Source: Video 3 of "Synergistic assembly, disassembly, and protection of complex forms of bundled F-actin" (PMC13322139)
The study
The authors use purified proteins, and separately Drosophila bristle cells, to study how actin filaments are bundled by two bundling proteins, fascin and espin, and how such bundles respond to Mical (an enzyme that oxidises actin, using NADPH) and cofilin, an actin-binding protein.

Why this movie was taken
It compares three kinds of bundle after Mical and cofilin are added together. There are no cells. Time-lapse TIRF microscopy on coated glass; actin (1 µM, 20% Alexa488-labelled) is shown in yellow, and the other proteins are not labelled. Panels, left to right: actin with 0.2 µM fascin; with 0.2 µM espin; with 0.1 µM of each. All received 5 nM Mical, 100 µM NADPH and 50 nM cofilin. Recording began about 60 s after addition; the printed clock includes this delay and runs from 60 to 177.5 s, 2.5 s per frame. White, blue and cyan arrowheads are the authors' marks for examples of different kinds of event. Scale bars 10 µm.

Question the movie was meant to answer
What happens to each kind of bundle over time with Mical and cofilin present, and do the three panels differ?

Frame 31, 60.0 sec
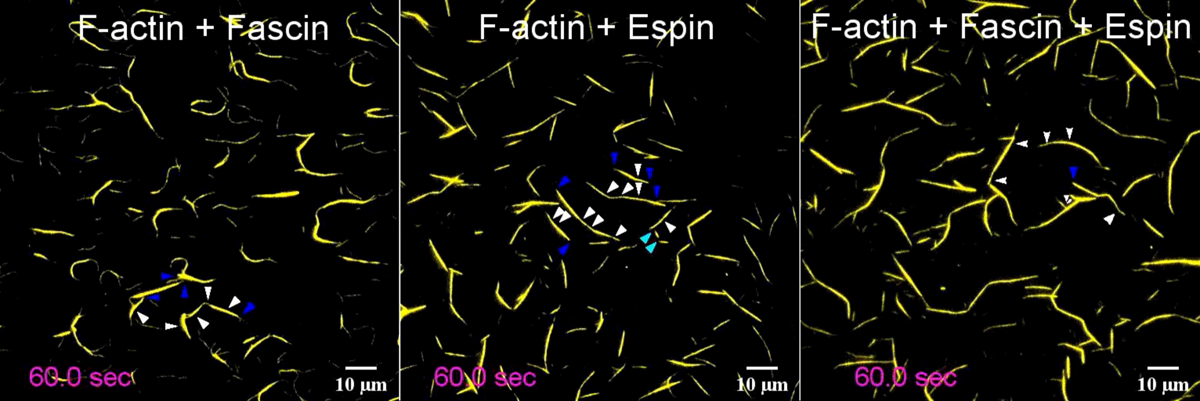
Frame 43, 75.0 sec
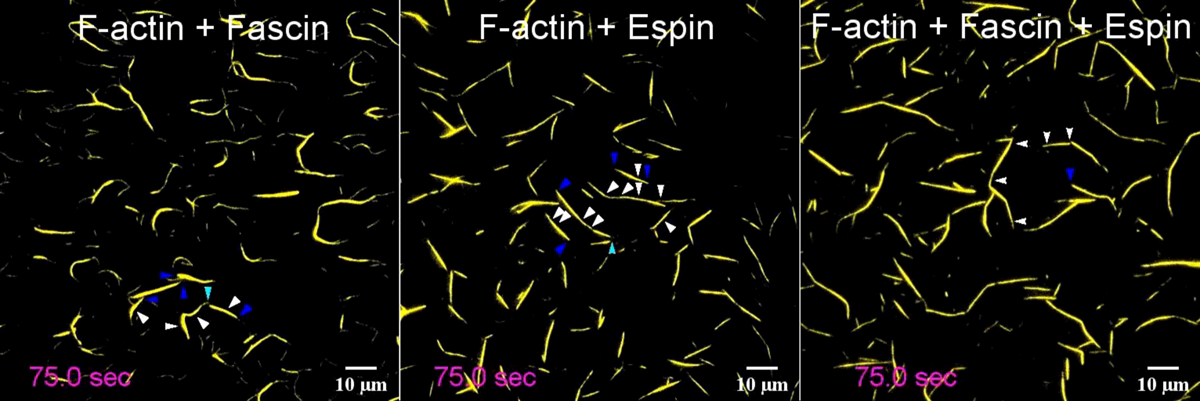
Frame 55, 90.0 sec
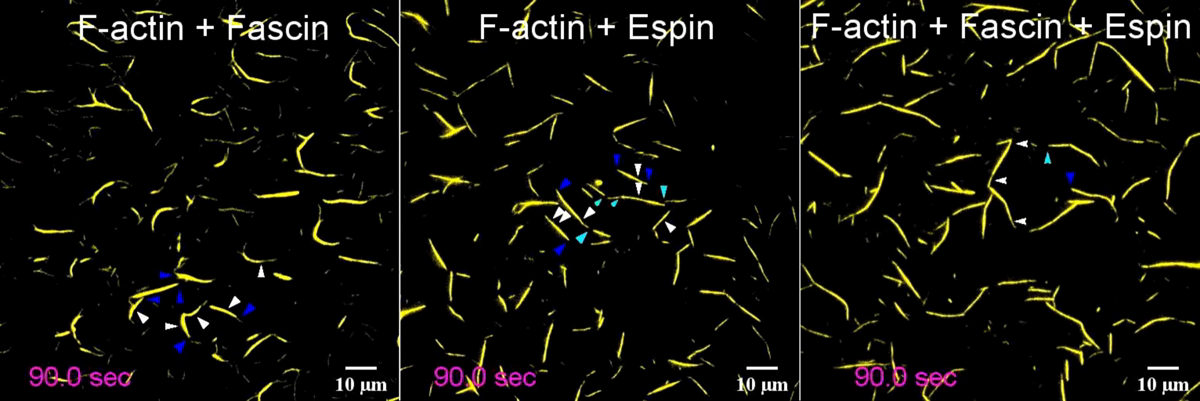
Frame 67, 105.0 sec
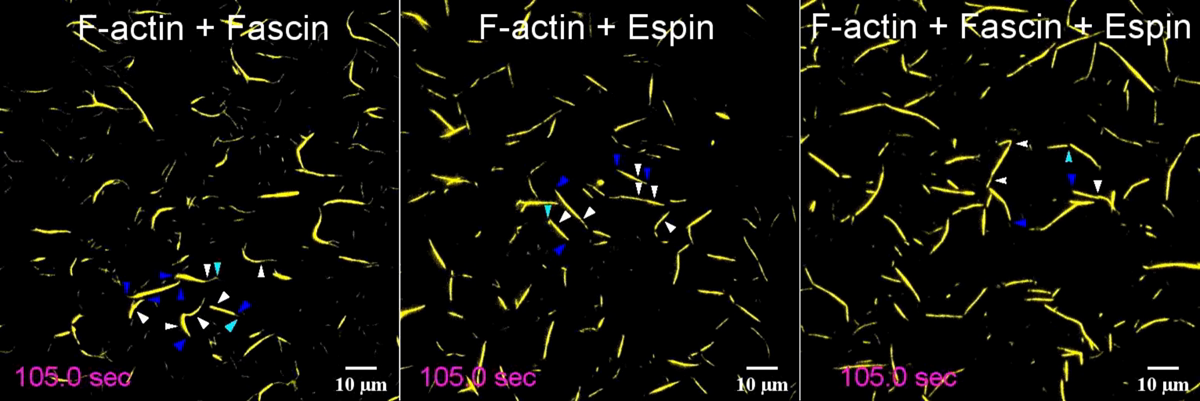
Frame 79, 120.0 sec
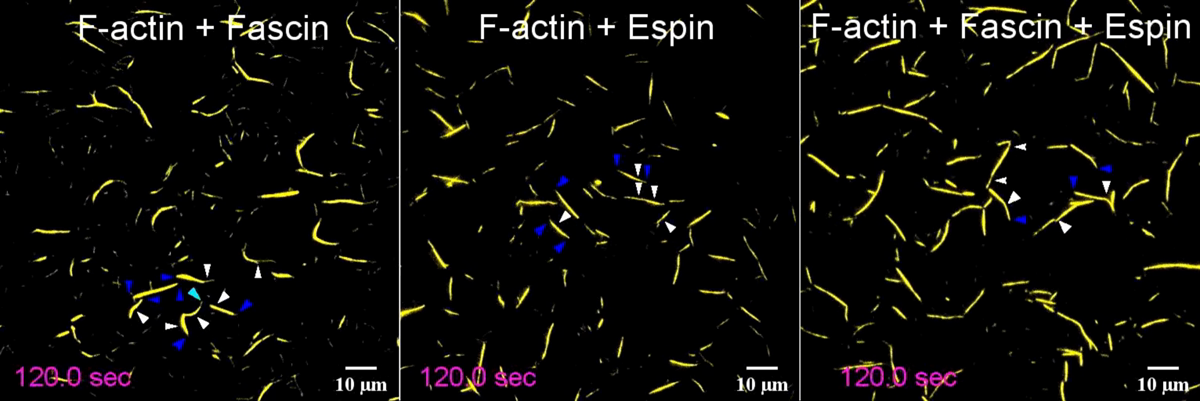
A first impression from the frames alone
Mixed bundles lose the same fraction as fascin-only bundles, not an intermediate fraction, although they hold half the fascin and also contain espin. Measured: the mixture keeps about 58% of its length, fascin alone 57% and espin alone 27%. Total crosslinker is 0.2 µM throughout, so a simple average would predict a value near 42%. Inference: fascin's behaviour may dominate when both are present, because a modest density of fascin bridges is enough, or because the thicker, longer mixed bundles offset espin's weakness. The obvious claim (mixed bundles are toughest) is not supported by fractional loss, but this non-additive result is informative.

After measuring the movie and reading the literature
Mixed bundles lost like fascin-only in one field
In one field per condition, actin bundles held by fascin plus espin lost about the same share of their length as bundles held by fascin alone and far less than espin bundles, but neither of two other movies repeats this and the paper's replicate averages put the mixture ahead, so the tie is not shown to be a rule.

What is missing comes first. There is one field per condition, no frame before addition, about 60 s of unseen loss that the authors call substantial, and no 0.1 uM fascin control. The cause cannot be tested here.

What is seen: between 60 and 177.5 s fascin bundles keep about 58% of their length, espin about 29% and the mixture about 59%. The mixture exceeds the average of the single-protein panels in 4 of 4 quadrants at each of three thresholds, and espin is always lowest. The tie with fascin is looser. By area fascin is ahead at all seven thresholds; undoing two panel-wide dimming steps puts fascin ahead, clearly so at high thresholds; starting at 90 s puts the mixture ahead. Counting pieces of at least 7 um favours the mixture at 4 of 4 thresholds. "About equal" is fair; "the same" is too strong.

The average is a natural benchmark only for bundles otherwise alike. Given the mixture's starting brightness, survival is 0.55 for fascin, 0.43 for espin and 0.53 for the mixture, and the excess over the average shrinks to 0.04, its interval including zero; by retained intensity it stays at 0.07, just above zero. Part of the non-additivity is therefore starting composition.

The full pattern repeats in 0 of 2 other movies, which have other treatments: with Mical alone espin keeps most, and with cofilin alone the mixture leads.

The paper already claims stronger than additive protection, and its disassembly averages place the mixture above fascin. It titrates the ratio under Mical alone. Against my preferred reading, its Fig 7C shows the mixture equal to fascin and above espin when oxidised actin is bundled, which gives fascin dominance some independent support, though that assay is bundling, not disassembly.

One disagreement is worth passing on. Fig 6B2 gives about 9% of fascin bundles remaining near 125 s. With my version of its 7 um rule, 13 of 23 or 9 of 21 fascin bundles persist, against 13 of 20 or 13 of 19 in the mixture, not a significant difference. The authors chose 10-15 bundles by hand and pooled three experiments, so this field may simply be a resistant one; no error is shown.

I judge field, early loss and measure most likely (about 58%), fascin dominance about 22%, size compensation about 15%, pure artefact about 5%. The nearest other paper opened, PMC10949937, covers fascin and cofilin without mixtures.

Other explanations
(1) Fascin behaviour dominates in mixtures (about 22%, raised from 15% after opening Fig 7C). FOR: Fig 7C, pelleted Mical-oxidised actin about 48% fascin, 31% espin, 50% mix at equal total crosslinker, and about 82, 67, 82% for normal actin (by eye): mix equals fascin, n = 3. Fascin contributes more to synergy (Fig S2C). AGAINST: 7C measures bundling, not disassembly by cofilin; disassembly averages put the mix above fascin; Video 2 puts the mix above both; loss in mixtures under Mical falls from about 37 to 18% as fascin rises from 0.1 to 0.3 uM at fixed total (Fig S3C).
(2) Thicker, longer mixed bundles offset espin's weakness (about 15%). FOR: matched to the mix's brightness, the excess over the average falls from +0.12 (0.02 to 0.21) to +0.04 (-0.03 to 0.10); larger fascin bundles resist cofilin better in PMC10949937. AGAINST: by retained intensity the excess stays +0.07 (0.01 to 0.13), and mix still exceeds espin after matching by 0.10 (0.02 to 0.17). Brightness saturates above about five filaments, so matching is imperfect.
(3) Bleaching, focus or display wholly responsible (about 5%). FOR: panel-wide steps in fascin and espin, and correcting them shifts fascin by up to 0.13 and espin by up to 0.21. AGAINST: shortening and breaks are visible in the overlay, and espin stays lowest after correction at all four thresholds.

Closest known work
PMC13322139 (source, opened): same movie; same on non-additivity and on espin being weakest; differs in plotting the mix above fascin for disassembly; Fig 7C shows mix equal to fascin for bundling. PMC10949937 (nearest other paper, opened, passages): fascin bundling slows cofilin attack, more with larger bundles and more fascin; no Mical, espin or mixture. Left as new after both: only the near tie in remaining length under Mical plus cofilin, in one field. Abstracts only, not opened: PMC5736627 (Mical-oxidised single filaments), PMC8478941 (fascin and alpha-actinin sorting), PMC2635933 (alpha-actinin and filamin stiffness). Rajan et al. 2023c (fascin, Mical, cofilin) was not returned by search and not read.

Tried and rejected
An unregistered brightness match made mixed bundles look weak; this was a 5 px drift and vanished on registration. More severing in the mix: not claimed, because extra pieces per 1000 px at the end are 10 and 10 (fascin) v 9 and 12 (mix), although mid-movie the mix peaks at 17 v 12.5 at threshold 60, and S4C reports less severing in the mix. Length-class matching had too few bundles (3-15 per class in fascin). Video 1 agreement at threshold 60 reverses with threshold. My earlier statement that no mix-equals-fascin result is plotted was too wide and is narrowed after Fig 7C.

